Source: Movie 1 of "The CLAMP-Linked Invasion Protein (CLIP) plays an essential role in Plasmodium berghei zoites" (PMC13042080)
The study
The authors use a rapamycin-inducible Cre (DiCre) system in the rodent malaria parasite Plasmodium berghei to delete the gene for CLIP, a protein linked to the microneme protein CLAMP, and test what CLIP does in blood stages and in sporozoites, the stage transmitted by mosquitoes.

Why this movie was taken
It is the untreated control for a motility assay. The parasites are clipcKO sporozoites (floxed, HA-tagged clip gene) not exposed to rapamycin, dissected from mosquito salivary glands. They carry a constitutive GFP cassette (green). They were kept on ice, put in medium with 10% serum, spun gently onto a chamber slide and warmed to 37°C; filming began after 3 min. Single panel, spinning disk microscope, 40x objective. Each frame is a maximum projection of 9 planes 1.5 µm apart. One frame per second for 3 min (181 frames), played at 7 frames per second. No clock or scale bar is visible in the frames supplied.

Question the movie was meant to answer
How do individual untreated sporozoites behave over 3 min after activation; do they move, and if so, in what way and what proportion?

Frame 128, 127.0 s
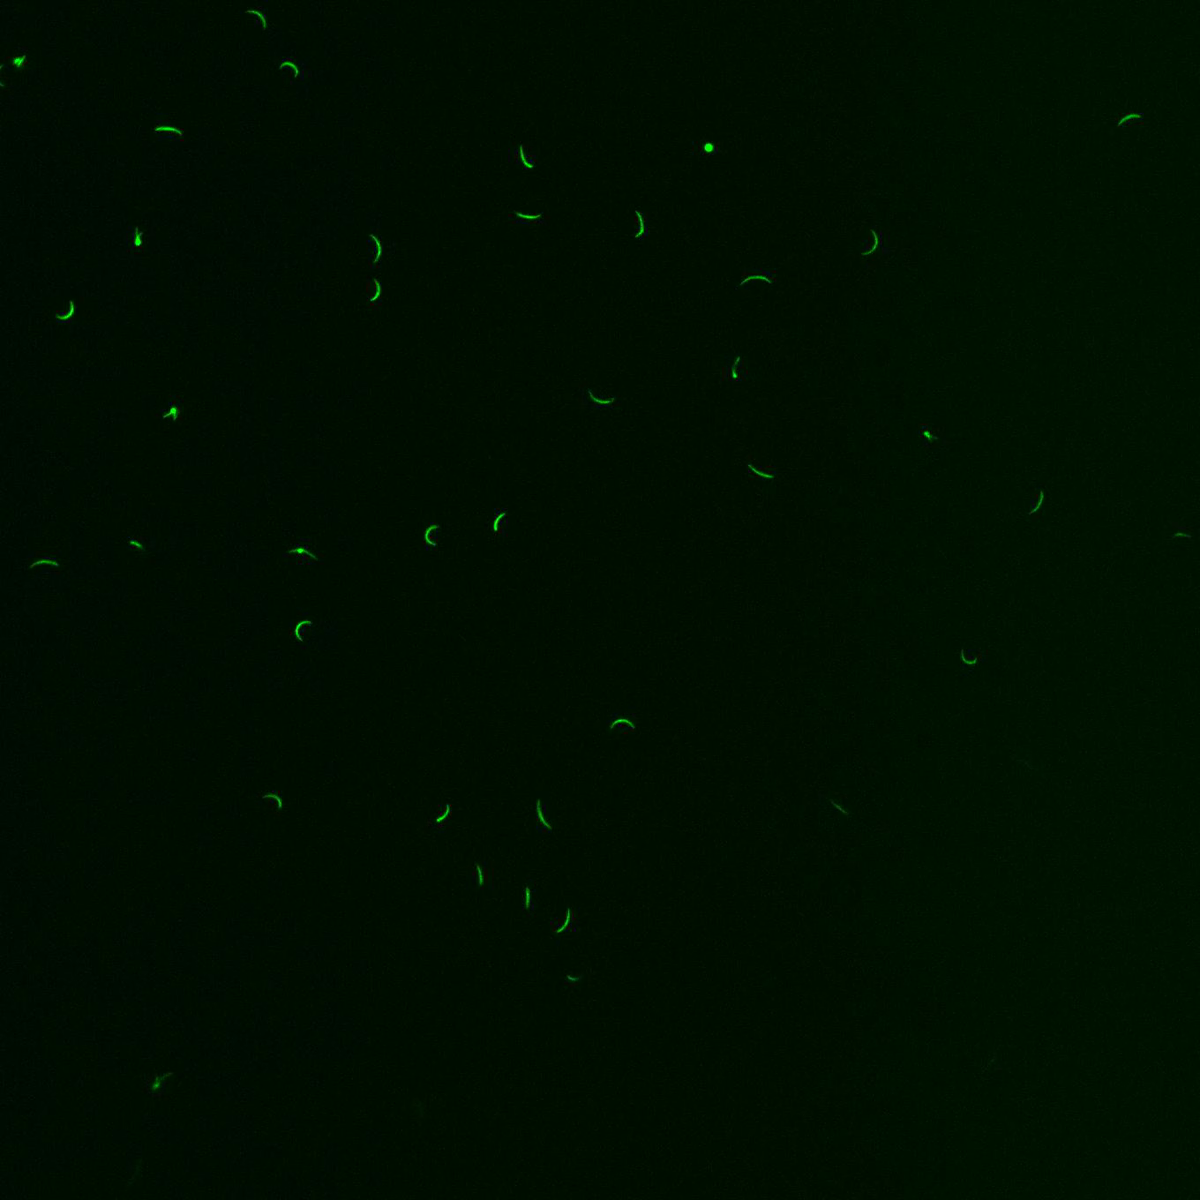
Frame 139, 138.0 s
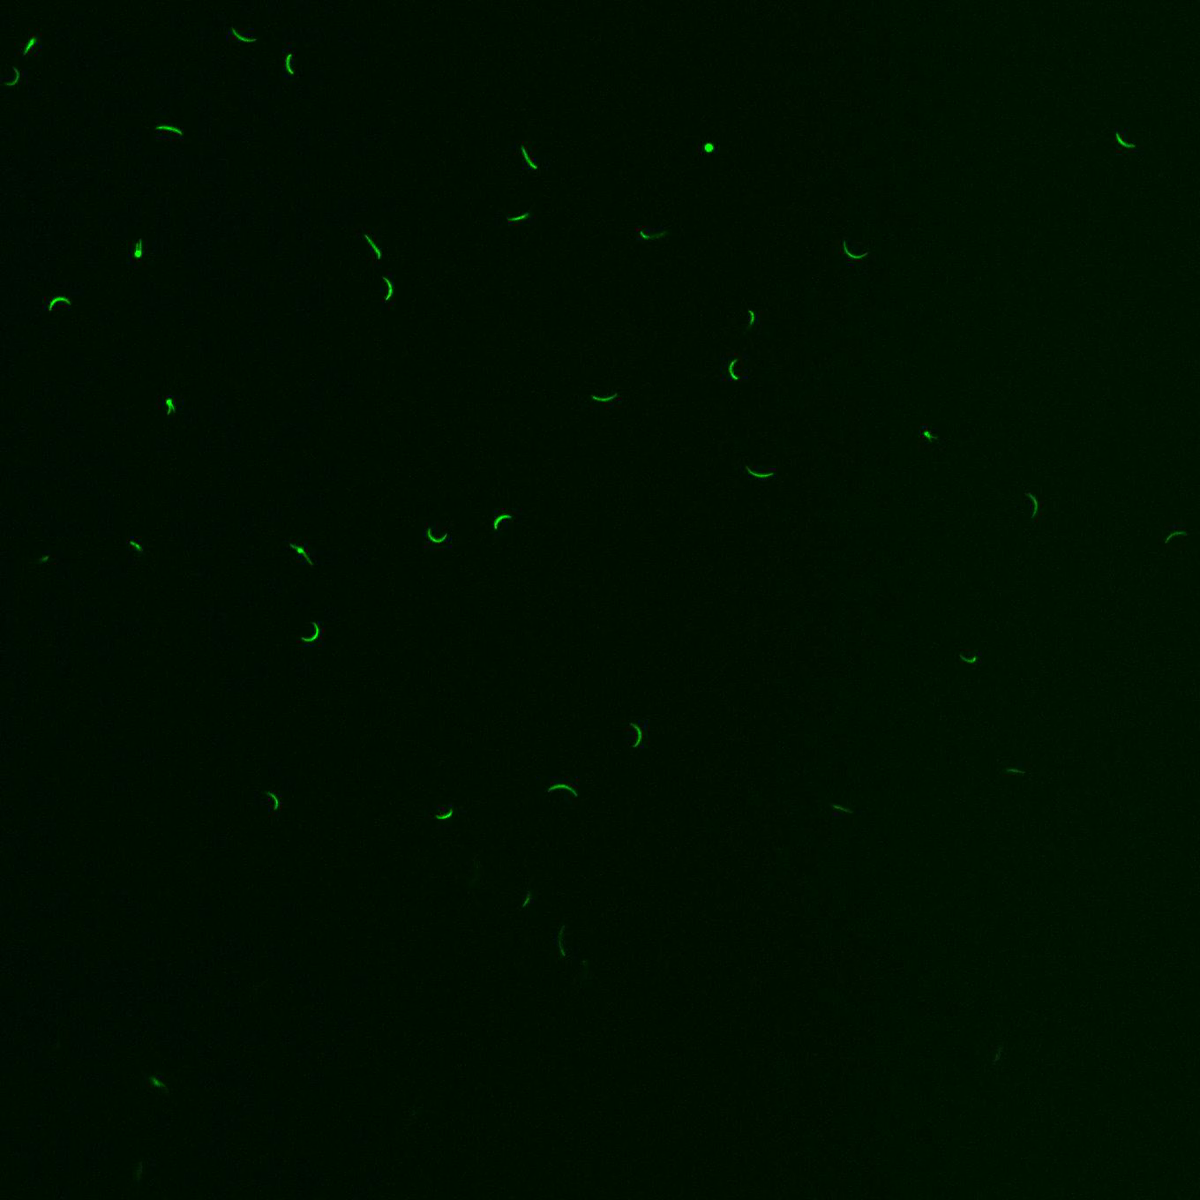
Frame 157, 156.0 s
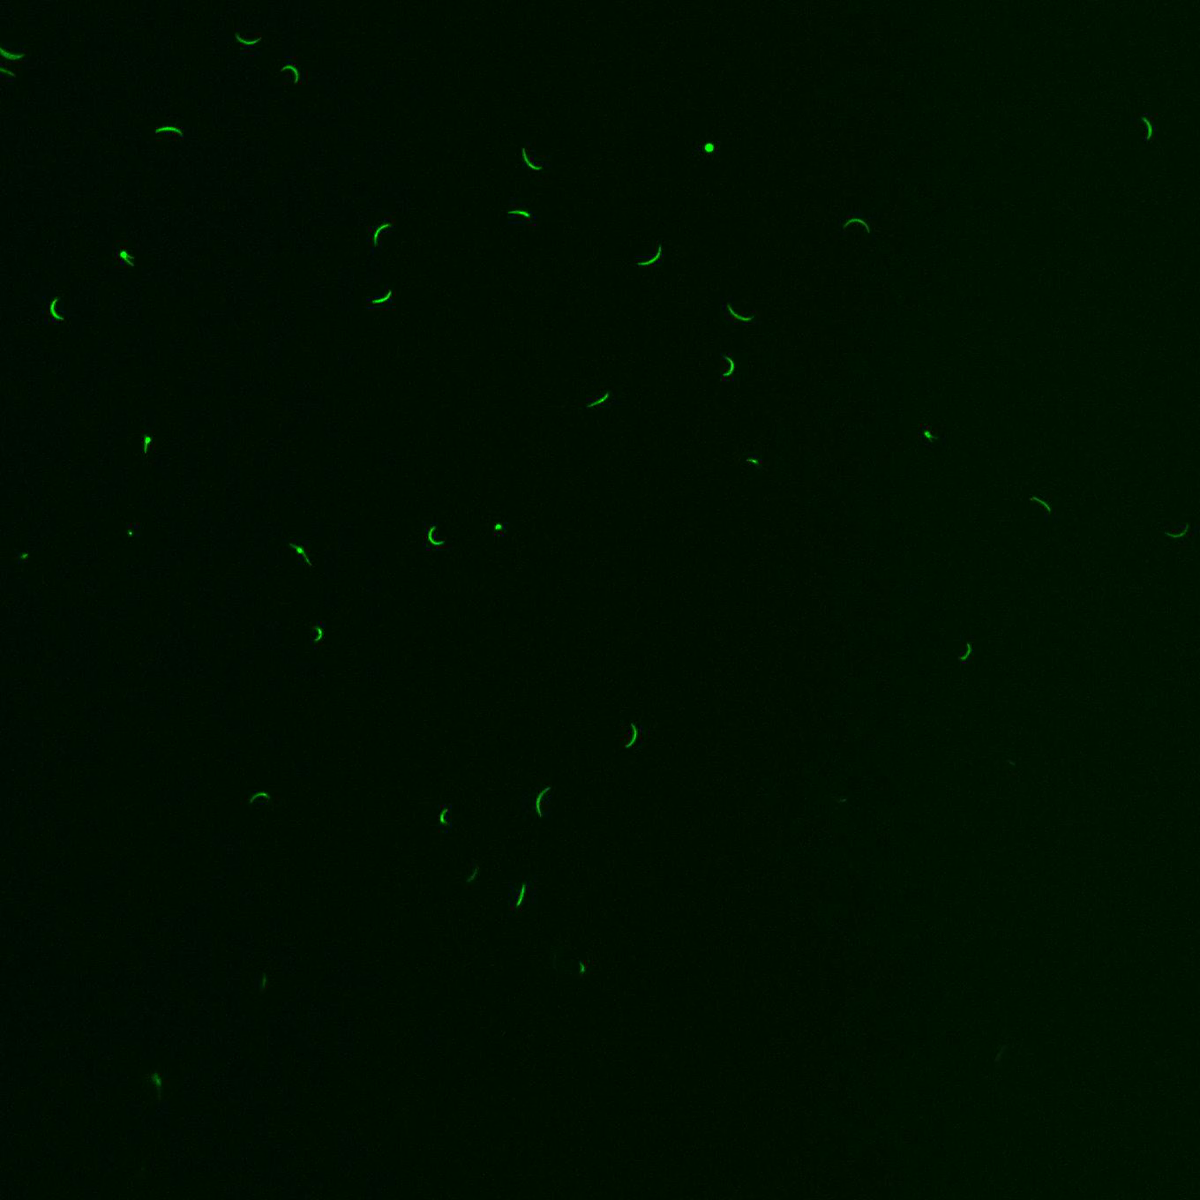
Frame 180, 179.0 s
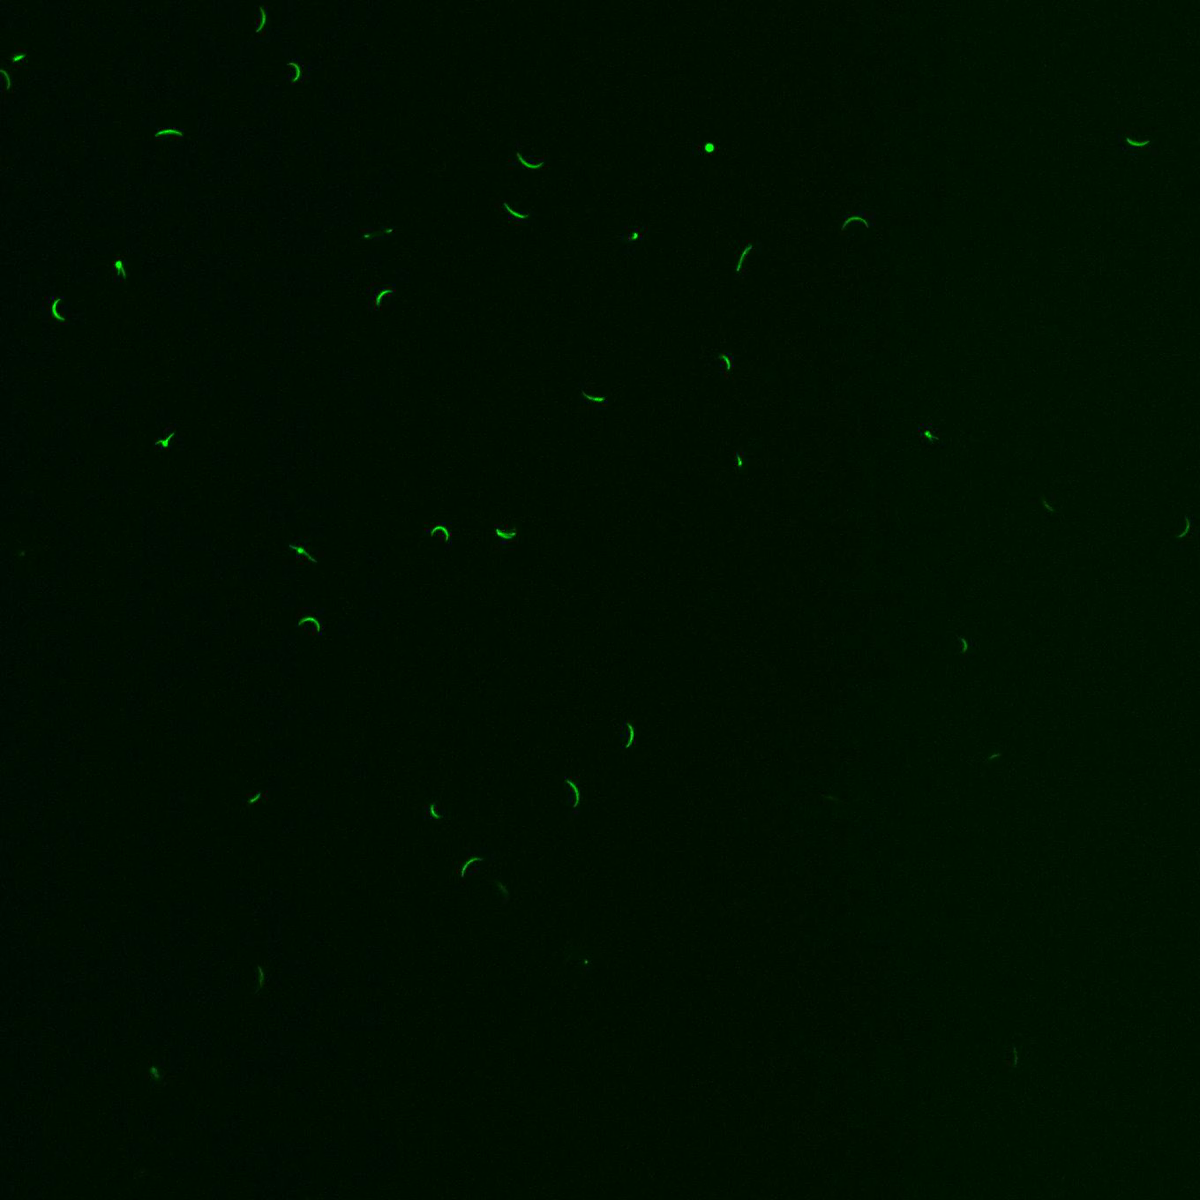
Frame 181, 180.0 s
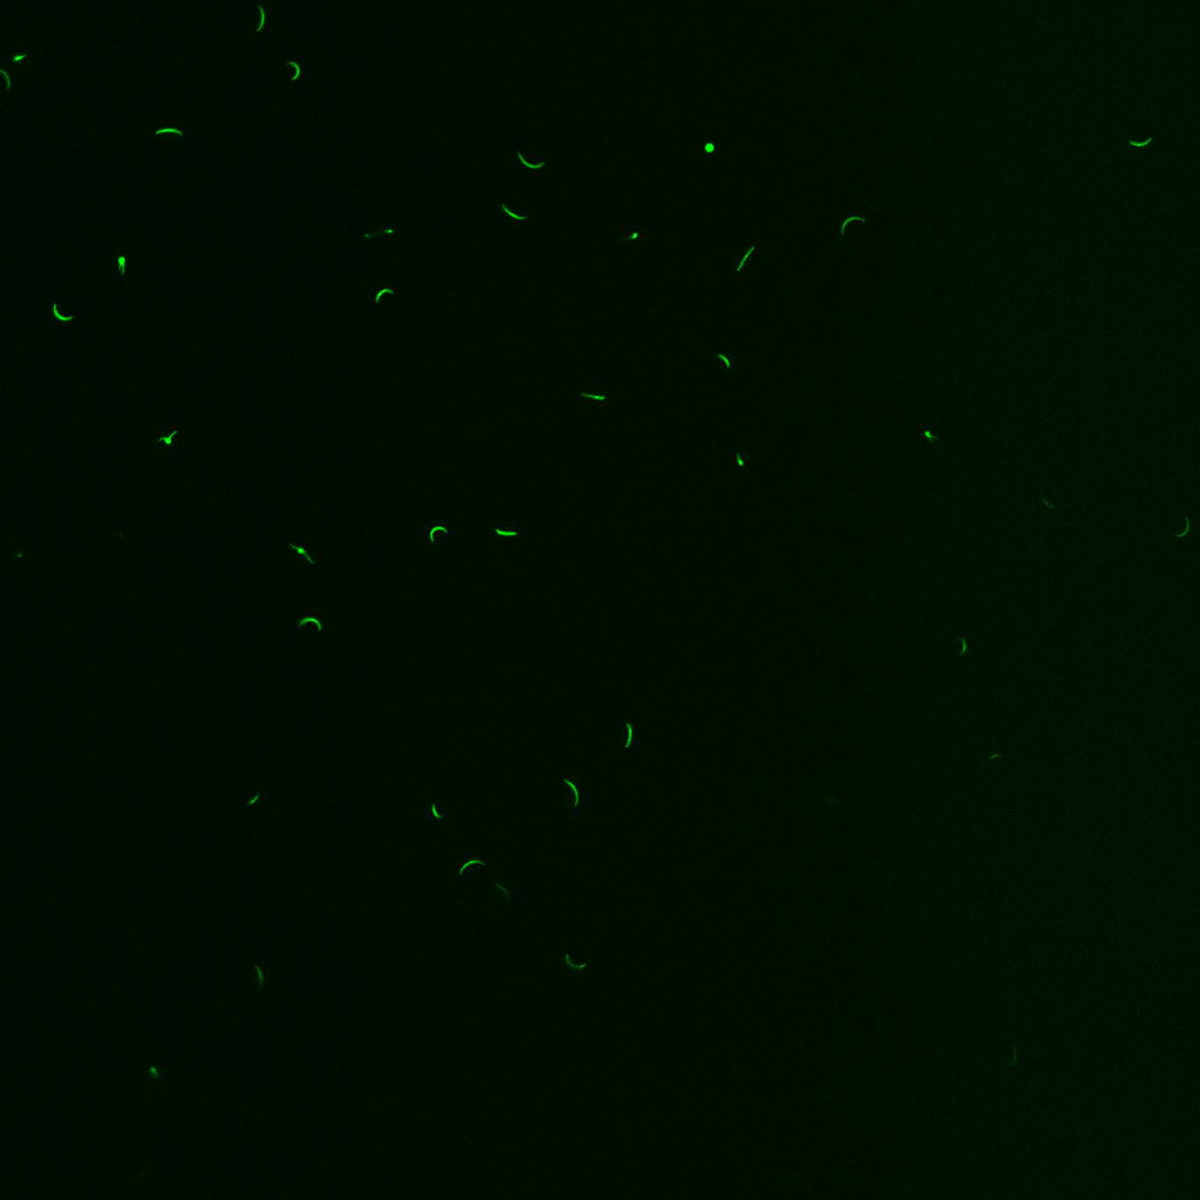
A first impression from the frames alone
A counterclockwise circler becomes a point, then a faint two-ended form, then glides clockwise: a possible sequence for turning over. Seen: this cell circles counterclockwise early, shortens and stays put from about 92 s, and is a point at 133 s. At 138-144 s it is faint and seems to show two separated ends. It is a full crescent by 149 s and then sweeps most of a clockwise lap. Established: the motor direction and body polarity are thought to be fixed, and gliding on flat supports is mainly counterclockwise. Inference: it may pass through an upright or arched state and settle on its opposite side, mirroring the path without reversing the motor. If so, the opposite face can give traction, at least for part of a lap. Backward movement is an alternative.

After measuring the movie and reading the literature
Gliding parasite may flip on its tail
Two of 18 circling malaria sporozoites, close neighbours, lifted one end while the other stayed almost in place, came down on the opposite side and glided clockwise instead of counterclockwise, which looks more like turning over than reversing, although no end marker proves it.

The two tests that would decide this, an apical marker and the unprojected z-stack, are not available. The reversal of turning is seen; turning over is inferred.

Sporozoites are curved and polarised, glide apical end first, and circle mainly counterclockwise on flat supports (established). A clockwise run means either gliding backwards or lying on the other face.

The first reader's sequence is real. The target circled counterclockwise for 87 s, almost four laps, stalled for about 40 s, lifted twice, then turned 356 degrees clockwise in 21 s at ordinary gliding pace. It was linked in every frame and drift was under 3 px. The 'two separated ends' are one body with a dim middle, at frames 131 and 145.

The first reader missed a second case. A neighbour about 100 px away circled counterclockwise to frame 136, lifted for about 14 s, and then went about 190 degrees clockwise. These are 2 of 18 circlers; the next largest clockwise run among circlers was 74 degrees. Being neighbours that lifted at nearly the same time, they may not be independent.

In both, the tip that trailed before the lift can be followed, within about 8 px in the target and about 5 px in the neighbour, to become the trailing tip of the clockwise run. A cell with the same front and rear but the opposite bend is a mirror image, so its other face must be down. This favours turning over. The weakness is that in the upright frames both measured ends lie near the anchor, and the brightest spot moves to the other one in target frames 136-137 and neighbour frames 146-148. An unseen swap of ends, and hence backward gliding, is not excluded.

Lifting does not dictate reversal: of 5 lifts followed by at least 90 degrees of gliding, 2 went clockwise and 3 counterclockwise. Both reversed cells lifted again soon after. What causes the lift is untested.

The treated movie contains no gliders and is no test. The paper's text and Fig 3F count circular gliding only.

The flip is probably already known. The nearest paper I opened, PMC12884444, covers handedness and polarity but I found no flip there. Kudryashev et al. 2012, which I could not open, reports from memory that sporozoites flip their ventral side up when switching direction. What may be left as new is only the route, seen in two cells.

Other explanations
1. Backward gliding without turning over (about 18%). For: also gives CW turning; ends could have swapped places unseen while upright. Against: in 2 of 2 cells the followed tip trails both before and after; speed is normal.
2. Passive swing about a tether, or local flow (about 7%). For: the two neighbours lifted at nearly the same time (frames 131-144 and 137-150); the lift itself may be passive waving. Against: the CW part is a crescent sliding along its own arc at gliding speed, the round body stayed put.
3. A different parasite arriving (about 2%). Against: frame-to-frame link, no other cell near.
4. Projection, compression or editing artefact (about 3%). Against: steady frame differences and some 20 s of smooth motion in two cells.

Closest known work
Nearest opened: PMC12884444: says sporozoites move apical end first, mainly CCW, and are chiral with dorsoventral polarity. Same: handedness bias. Not found there in the passages read: a switch of handedness or a flip.
Probably closest overall, NOT opened: PMC4116596 (Kudryashev et al. 2012, 'Structural basis for chirality and directional motility of Plasmodium sporozoites'; not in the open collection; identity from a reference list). From memory, only a lead: the minority direction is slower and less persistent, and photobleaching showed that sporozoites flip their ventral side up on switching direction. If so, the flip itself is known. My CW speeds do not show the slowing.
Also opened: PMC3116815, classes not attached, attached, waving, CCW, and suggests that in 3D a parasite detaching on one side could adhere on the other; PMC4943629, coronin mutants detach and move back and forth over one adhesion site; PMC10047546, CLAMP study, same assay, no handedness found; PMC12583564, PMC8557484, PMC12019134, PMC9984467, nothing relevant in the passages found.
Left as possibly new: only the visible route, one end pinned and the other lifted for about 14 s, in 2 cells.

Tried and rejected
Drift, splices and cell swapping: rejected as causes. Handedness of the whole field: 2 clear CW runs. One window sum for the neighbour, frames 26-51, came out at -343 degrees; it had only 11 usable frames, and the plot shows a jump across lifted frames, so I treat it as an unwrapping error: the step-limited sum after that lift is +378. Lift outcomes: other lifts were followed by only +54, +27 and +3 degrees and were not scored. Of the 3 scored CCW outcomes, no. 9's earlier lift has no known handedness before it, and no. 40 lies at the field edge. Treated movie: no track exceeded 84 degrees in 25 frames, so it is uninformative.

